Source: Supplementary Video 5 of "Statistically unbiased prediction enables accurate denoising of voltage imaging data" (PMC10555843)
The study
The authors developed SUPPORT, a self-supervised neural network that estimates each pixel from its neighbours in space and time, without using that pixel itself. They test it on voltage imaging and on other kinds of microscopy data.

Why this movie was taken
It tests the method on a volumetric time-lapse of C. elegans, described as freely moving. The nuclei of all neurons carry the red fluorescent protein mCherry (H20 promoter), which marks position, not activity. Volumes of 20 axial slices were taken by spinning disk confocal microscopy at 4.75 volumes per second; denoising was done plane by plane. Colours code depth, from -14 µm (blue) to +14 µm (red). One view fills the frame; the corner label says whether it is the "Noisy" input or "SUPPORT denoised". The first frame is labelled noisy and the last denoised; when the label changes in between is not stated. The printed clock runs from 6.53 to 118.11 s. No scale bar is visible.

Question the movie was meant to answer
How do the labelled nuclei and the background look over time, and does their appearance differ between the noisy and denoised images?

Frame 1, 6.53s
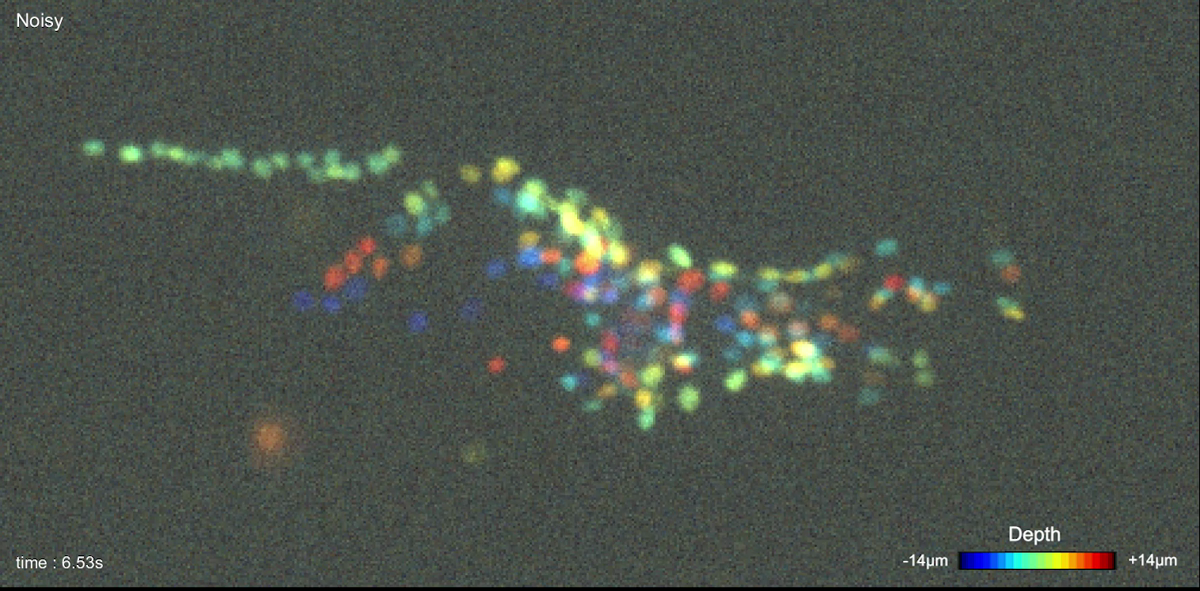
We are looking at the nervous system of a *C. elegans* head, reported by mCherry in neuronal nuclei. The adult hermaphrodite has 302 neurons, many of them packed into head ganglia around the nerve ring, where sensory input is turned into commands for the body wall muscles; motor neurons along the ventral cord drive those muscles. The H20 promoter also labels a few glial, hypodermal and probably pharyngeal gland nuclei (PMC7081613), so not every spot need be a neuron. Because mCherry reports where nuclei are, not whether neurons fire, any movement will come from the body shortening, bending or deforming. The worm is described as freely moving, but an earlier recording with nuclear mCherry, 20 slices 1.4 µm apart and 4.75 volumes per second used an unparalysed adult held in a microfluidic channel (PMC4894571), so this one is probably restrained too.

The worm probably lies on its side: a single file of nuclei at mid-depth looks like the ventral cord, perhaps beginning with the retrovesicular ganglion, and leads to the dense head ganglia, while nuclei at both depth extremes fit left and right lateral ganglia. The sparser nuclei at the opposite end would then be toward the nose. Many nuclei already stand apart, but crowded ones merge, partly because depths are superimposed, and the faintest nearly sink into the grainy noise. The large diffuse spot away from the ganglia could be a non-neuronal nucleus. One frame cannot show whether the worm is moving.

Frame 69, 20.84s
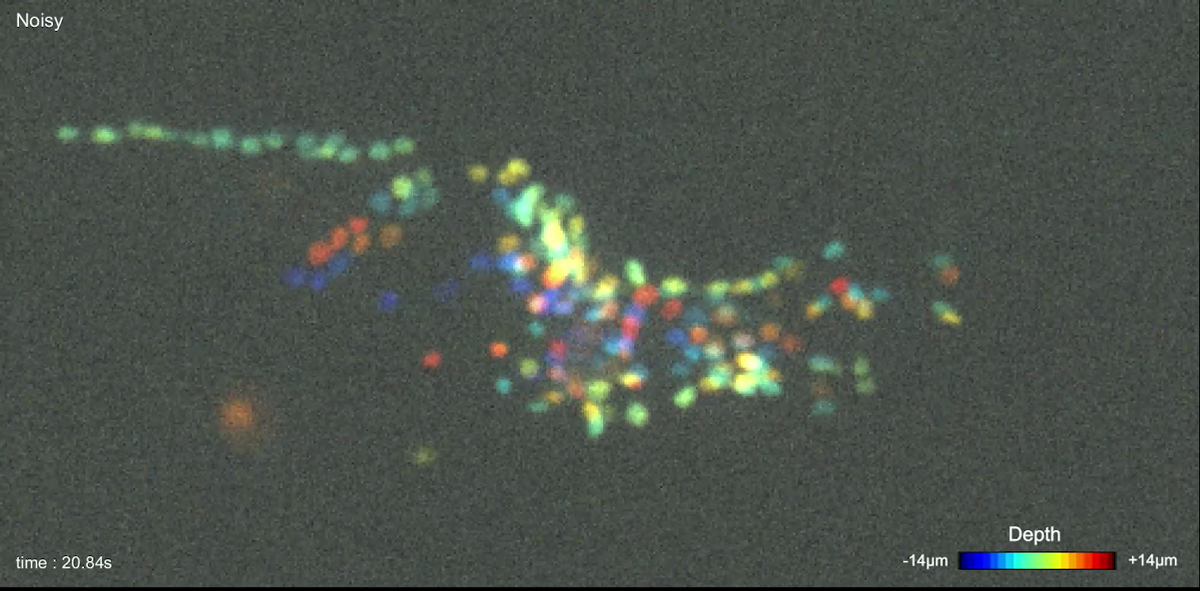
The worm stretches its head forward and then pulls it back, while the trunk changes length in the opposite sense. Until about 13.7 s the nuclei nearest the nose advance, the distance from the front of the ventral cord to the nose grows by roughly 15%, and the visible cord shortens by about 6%. The head then loses about a fifth of its length, most abruptly in the last 2.3 s, ending about a tenth shorter than at the start. Meanwhile the cord lengthens by more than a fifth, as its rear slips backward and its front creeps forward. Because the two regions move apart and the ventral ganglia fold into a steeper band between them, this is deformation of the body rather than drift of the whole animal.

Most nuclei keep their depth, which argues against rolling or tilting. *C. elegans* is a fluid-filled tube with longitudinal body wall muscles, so the retraction is probably shared dorsal and ventral contraction in the head. Fluid pushed out of the head, or relaxing trunk muscle, could lengthen the trunk; the mCherry cannot show which, nor which neurons drove it.

The diffuse spot moves forward and back with the head, suggesting that it belongs to the worm.

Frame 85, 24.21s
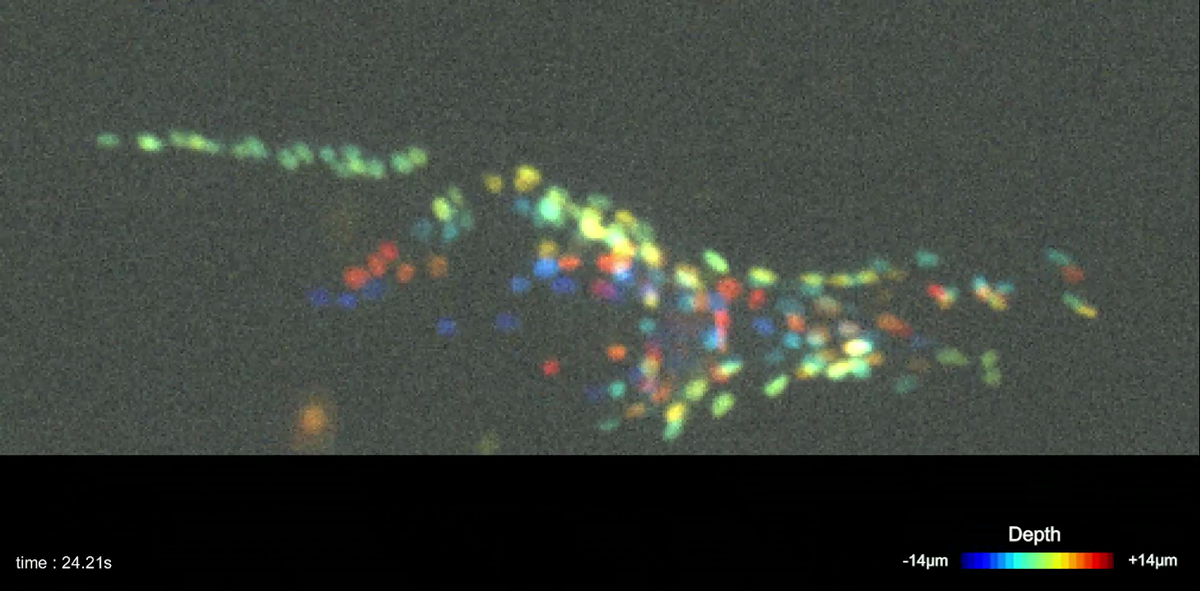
The worm reverses its retraction and pushes its head forward again, lengthening it past the start of this interval by about a fifth from the front of the ventral cord to the nose. The head stays short until about 21.9 s, then the nose nuclei advance, fastest around 23.2 to 23.6 s. The folded ventral ganglia straighten into a shallower band, and nuclei around the probable nerve ring spread apart, so more of them stand alone.

The cord's rear nuclei also move forward, more than its front ones, shortening the visible cord by about a tenth. The dorsal nucleus and diffuse spot advance too, so the trunk now takes part, again changing length opposite to the head. Probably head muscles relax while muscle farther back contracts, with pressurised body fluid helping extend the head; forward crawling could contribute.

Most nuclei keep their depth. The label is gone, and a dark, grain-free zone spreads from the dorsal side, probably the start of the denoised view. It stops just short of the faint dorsal nucleus, so it holds no nuclei and cannot yet show what denoising does to them.

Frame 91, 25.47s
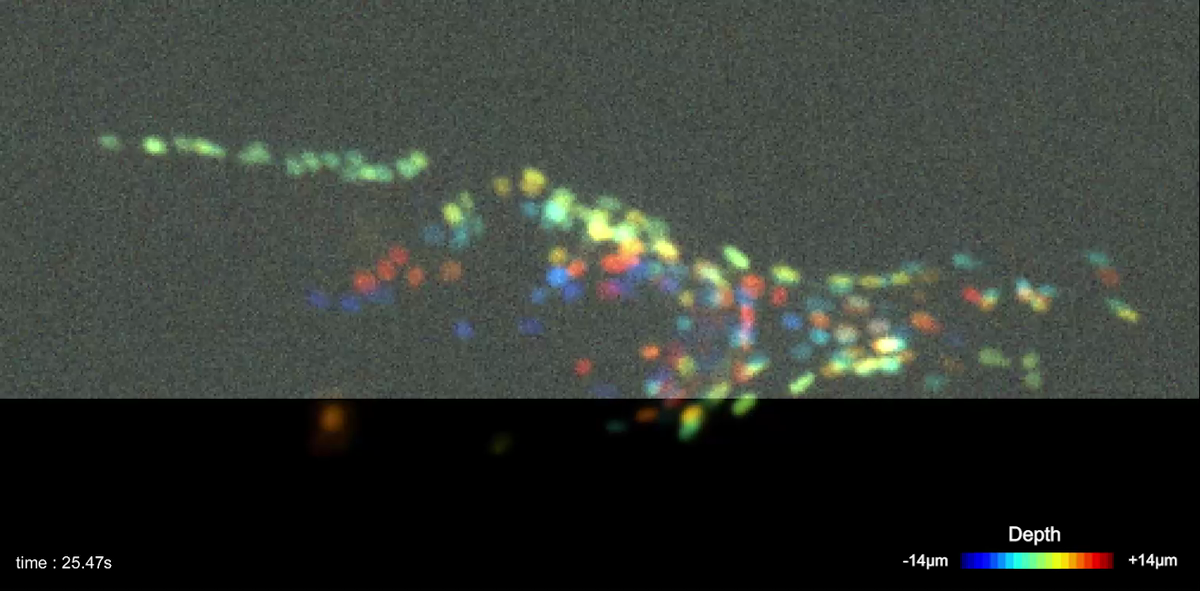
The head keeps lengthening, but more slowly and now against a still trunk. From the front of the ventral cord to the nose, it gains about 6% in roughly 1.3 s, slowing slightly. The cord hardly moves, the ventral ganglia advance a little, the probable nerve ring more, and the nose most. This graded stretch makes forward crawling a weaker explanation and fits head muscles relaxing while body fluid pressure extends the head. Some lateral nuclei behind the ring slide forward more than the ventral ganglia, so inner or lateral tissue probably shears past the body wall, perhaps carried by the pharynx. Depths hold, so the worm is not rolling.

The dark zone spreading from the dorsal side now crosses nuclei and looks like a sweep from noisy to denoised. Dorsal ganglion nuclei continue across it without a break in position, and the faint dorsal nucleus and diffuse spot persist against a dark, grain-free background. Their continuity argues against invented nuclei, though the darker background may partly reflect display scaling.

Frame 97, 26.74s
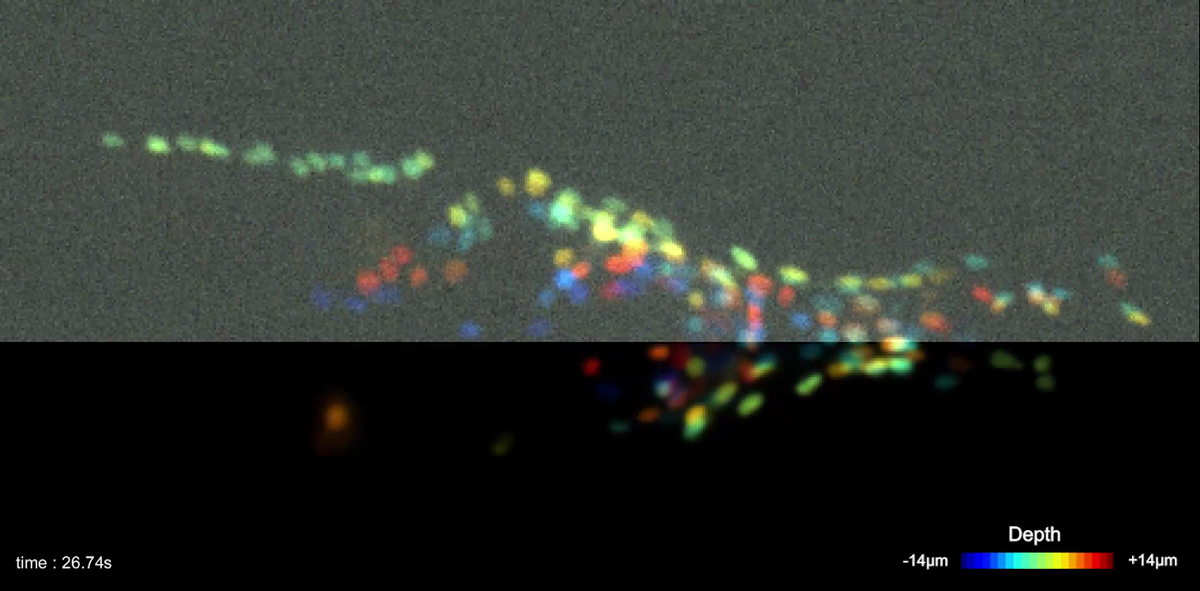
The head's extension runs out, and the worm holds the long posture. The nose nuclei creep forward until about 26.1 to 26.3 s, then stay put, and the distance from the front of the cord to the nose grows by only about 1%. The ventral cord, ganglia and diffuse spot shift forward slightly too, so part of this last advance is the whole body moving. Head muscle tension and body fluid pressure have probably come into balance, though mCherry cannot show this.

This near-stillness makes a good comparison as the sweep passes dorsal ganglia and the dorsal part of the probable nerve ring. The same nuclei persist with the same positions and depths, and two dorsal nuclei near the nose now stand apart more clearly. Faint deep nuclei survive, as does a dim haze in the crowded region, perhaps out-of-focus light. Nuclei superimposed in depth still overlap, which removing noise cannot undo.

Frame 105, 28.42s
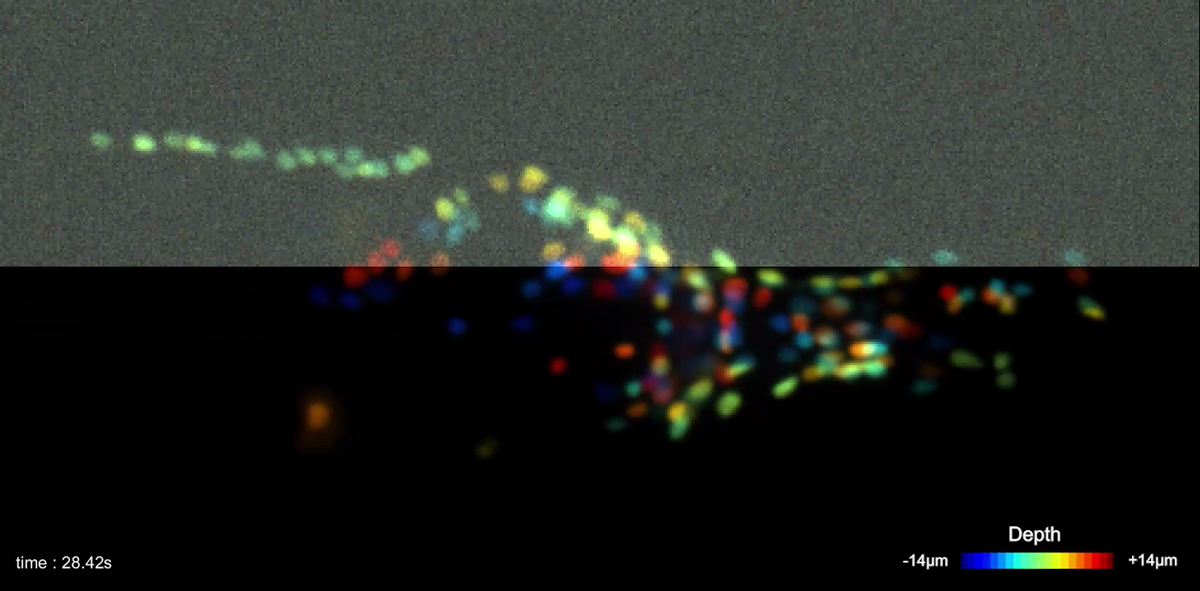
The worm holds the long posture for about one more second, then begins a new retraction. The nose stays almost still until about 27.6 s, then draws back at increasing speed, so the head loses about 6% of its length, nearly all in the last 0.6 s. The displacement is graded: the nose moves most, the probable nerve ring less, and the front of the ventral cord hardly at all. This repeats the earlier extension in reverse and fits head muscles contracting. The cord's rear slips backward, lengthening the visible cord by about 3%, so displaced body fluid may be stretching the trunk. The dorsal nucleus and diffuse spot slide back more than nearby ventral nuclei, suggesting shear or uneven muscle shortening. Depths hold.

During the pause, the sweep crosses ring and lateral nuclei without displacing them. Removing the grey grain makes their depths easier to read and separates neighbours around the ring, though a dim haze remains there.

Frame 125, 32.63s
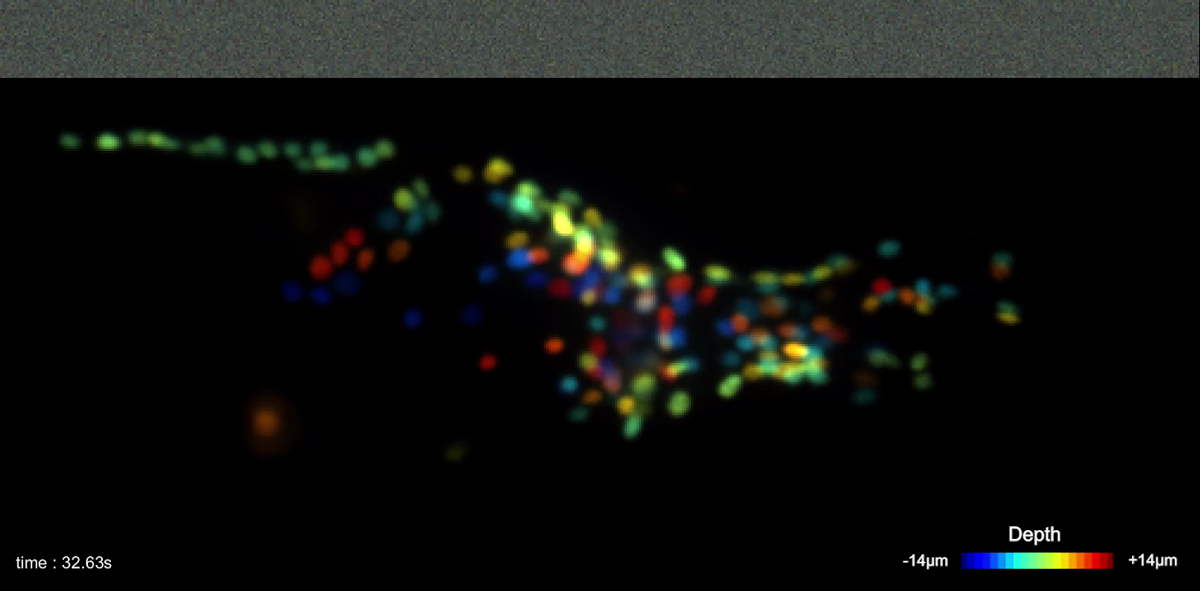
The retraction that had just begun stalls and the worm pushes forward again before a stronger pull back. From about 29 to 30.5 s the head regains some 4% of its length while the trunk moves forward slightly, then holds until about 31.2 s. The nose then retreats, fastest after 32 s, and the head loses about 11%.

This time the ventral cord slides backward almost intact, accounting for roughly 40% of the nose's retreat, so head shortening now combines with movement of the whole body. The beginning of backward crawling could explain it, though movement relative to the stage cannot be excluded. Lateral nuclei behind the ring retreat about twice as far as ventral ganglion neighbours, again suggesting that inner tissue slides past the body wall. The ventral ganglia steepen and anterior nuclei crowd together; depths hold.

The sweep has passed the ventral ganglia and cord, where the same nuclei persist in order with clearer gaps. Remaining grain covers only a region without nuclei.

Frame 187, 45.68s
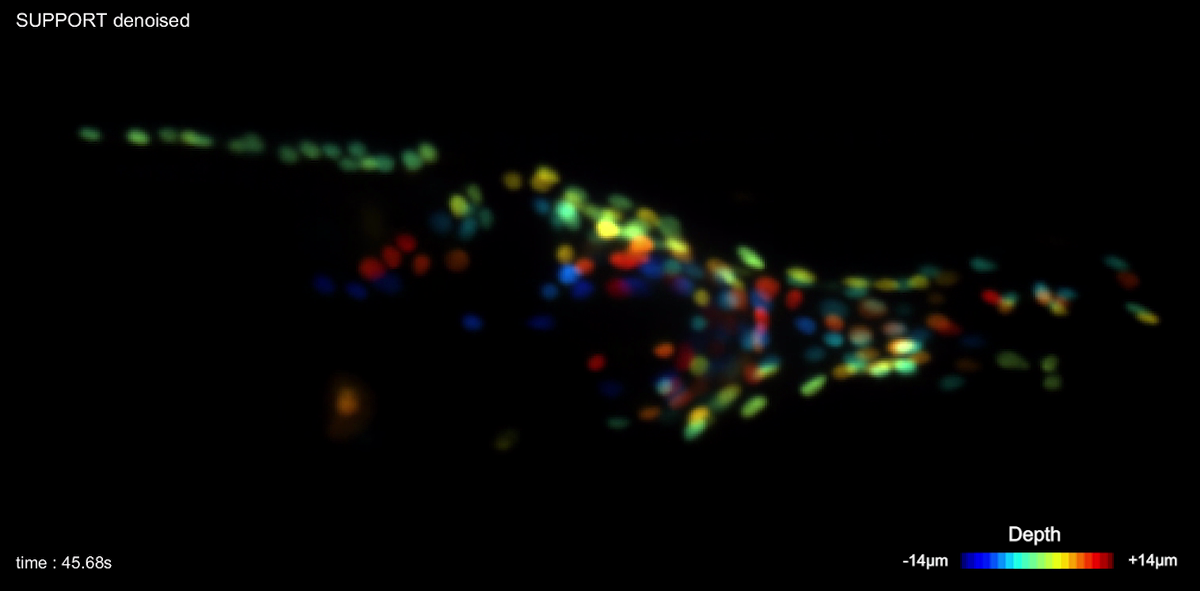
The worm finishes its retraction, makes one brisk head extension and return, rests short for about six seconds, then extends strongly again. By 33.3 s the distance from the front of the ventral cord to the nose falls by another 4%. It then grows by about 19% to 36.0 s and loses a tenth by 37.5 s, so this cycle takes only about four seconds. The head barely changes until 43.6 s. In the last two seconds it lengthens by about 12%, while the ventral cord also advances, accounting for more than a third of the nose's travel. Head extension thus combines with whole-body movement, possibly an attempt to crawl forward. The cord's backward slide ends by 33.3 s, so sustained backward crawling is not supported.

With each extension the ventral ganglia flatten and nuclei around the probable nerve ring spread, the displacement again growing toward the nose, fitting head muscle relaxation under fluid pressure. The diffuse spot advances more than the nearby cord, so dorsal or inner tissue probably stretches or slides unevenly. Depths mostly hold.

The sweep is complete, and the same nuclei persist on a grain-free background. Some look elongated in the final frame, from tissue stretch or from motion during acquisition.

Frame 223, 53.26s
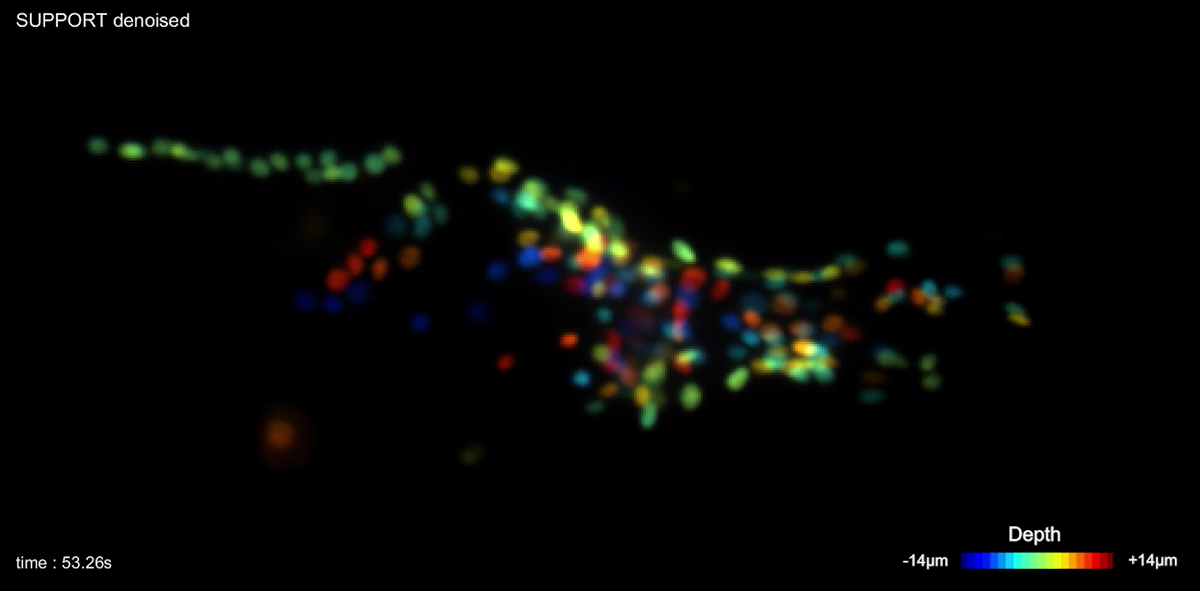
The worm retracts its head and re-extends it, then shortens its trunk first and its head second. The distance from the front of the ventral cord to the nose falls by about 6% by 48.8 s and recovers by 50.7 s.

From 49.6 to 52.2 s the cord shortens by about 13%, while the head is extending or still long. At first the cord's front draws back, then its rear nuclei move forward. Only then does the head lose about a tenth, fastest after 52 s, as the ventral ganglia steepen and the cord slides back at nearly constant short length. Trunk and head muscles therefore probably contract in turn. Both regions end short, so fluid passing between them cannot be the whole account. The dorsal nucleus and diffuse spot end about 8 to 10% farther from the ventral side than at 50.7 s, as expected if a body of fixed volume thickens when it shortens, though slight rolling could contribute.

Dorsal ring nuclei look rounder in the short posture, favouring tissue stretch for their earlier elongation. A nucleus behind the ring separates from its neighbours during retraction and overlaps them again during extension, so posture, rather than denoising, probably determines whether it stands apart.

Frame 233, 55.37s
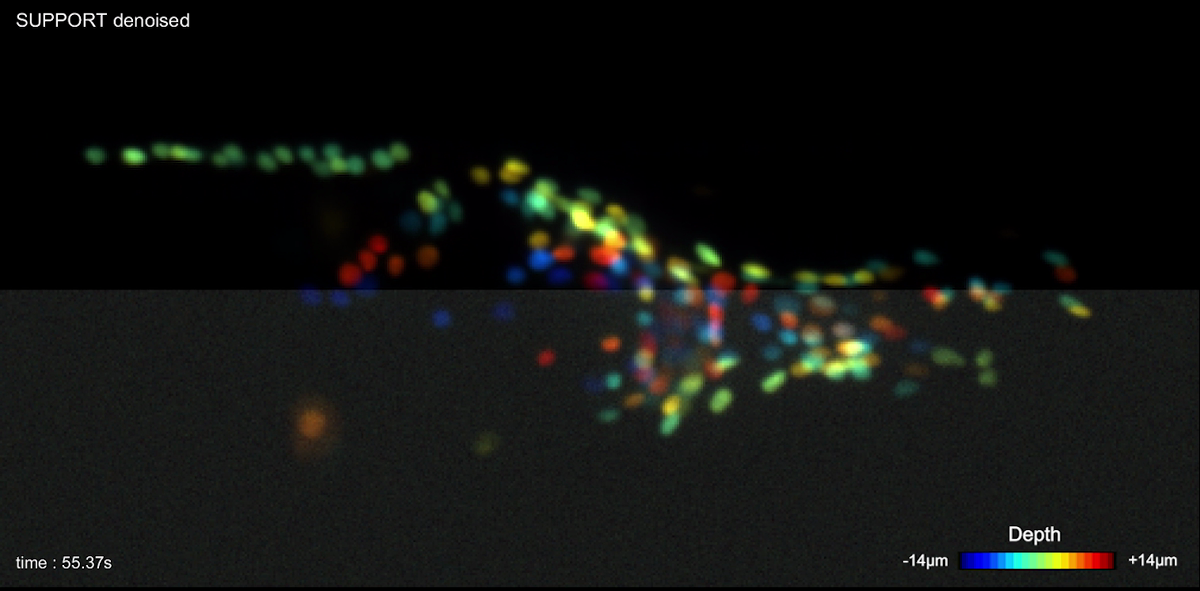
The worm relaxes out of its shortened posture and pushes its head forward again. After a near-still start, the nose advances fastest at about 53.9 to 54.3 s, then slows. The head gains about 8% and the ventral cord nearly 4%, so head and trunk muscles probably relax together under body fluid pressure. The cord also straightens. The dorsal nucleus ends about 3% closer to the cord, fitting constant-volume thinning.

Lateral nuclei behind the probable nerve ring advance about three times as far as the brightest ventral ganglion nuclei, strengthening the case for inner tissue sliding past the body wall. The nose nuclei remain elongated as motion slows, favouring tissue stretch over acquisition blur. Depths mostly hold.

Grain and a grey background fade in across the dorsal half from about 54.95 s, despite the unchanged label, probably restoring the noisy input. Nuclei stay continuous across the boundary, while faint deep ones lose contrast.

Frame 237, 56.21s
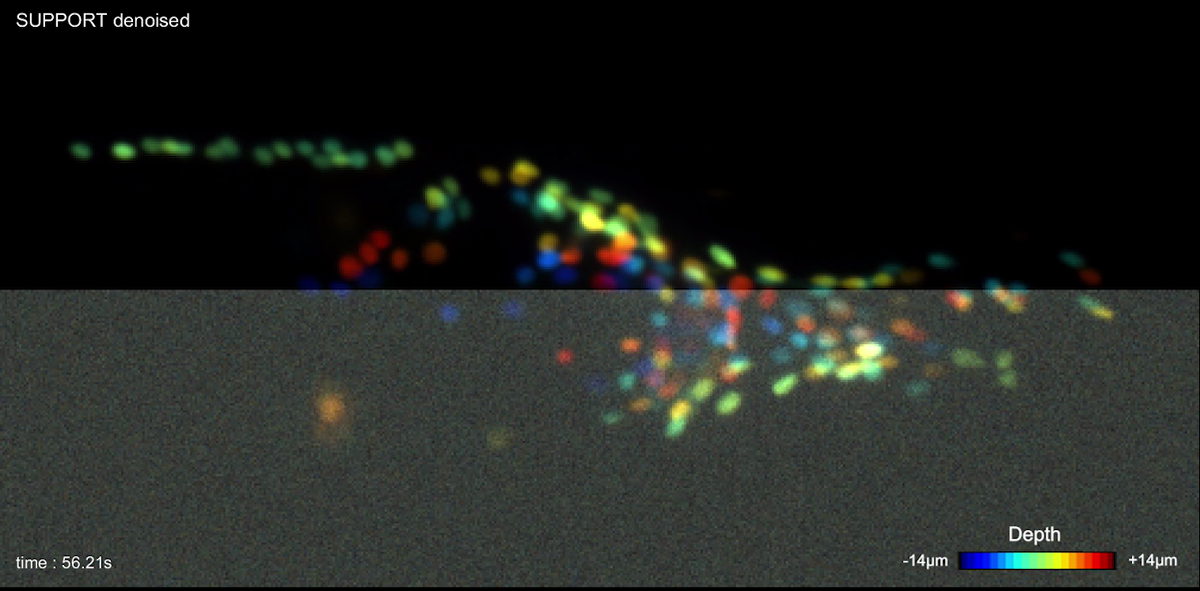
The worm lengthens at both ends, trunk first and head second. From about 55.6 s the rear nuclei of the ventral cord slide backward while its front stays nearly fixed, so the visible cord gains about 6%. The nose stays almost still until about 55.8 s, then advances, fastest in the last 0.2 s, and the head gains about 3%. Because the two ends move apart, forward crawling or stage drift alone cannot explain this. It fits relaxation of longitudinal body wall muscle spreading along the body under fluid pressure, though mCherry cannot show what drives it.

The diffuse spot moves about 4% closer to the cord, again fitting constant-volume thinning. Some nuclei just behind the probable nerve ring advance about twice as far as the brightest ventral ganglion nuclei, so tissue sliding continues. Depths hold.

The grain and grey background strengthen across the dorsal half, washing out faint deep nuclei, while brighter ones stay distinct and continue across the boundary.

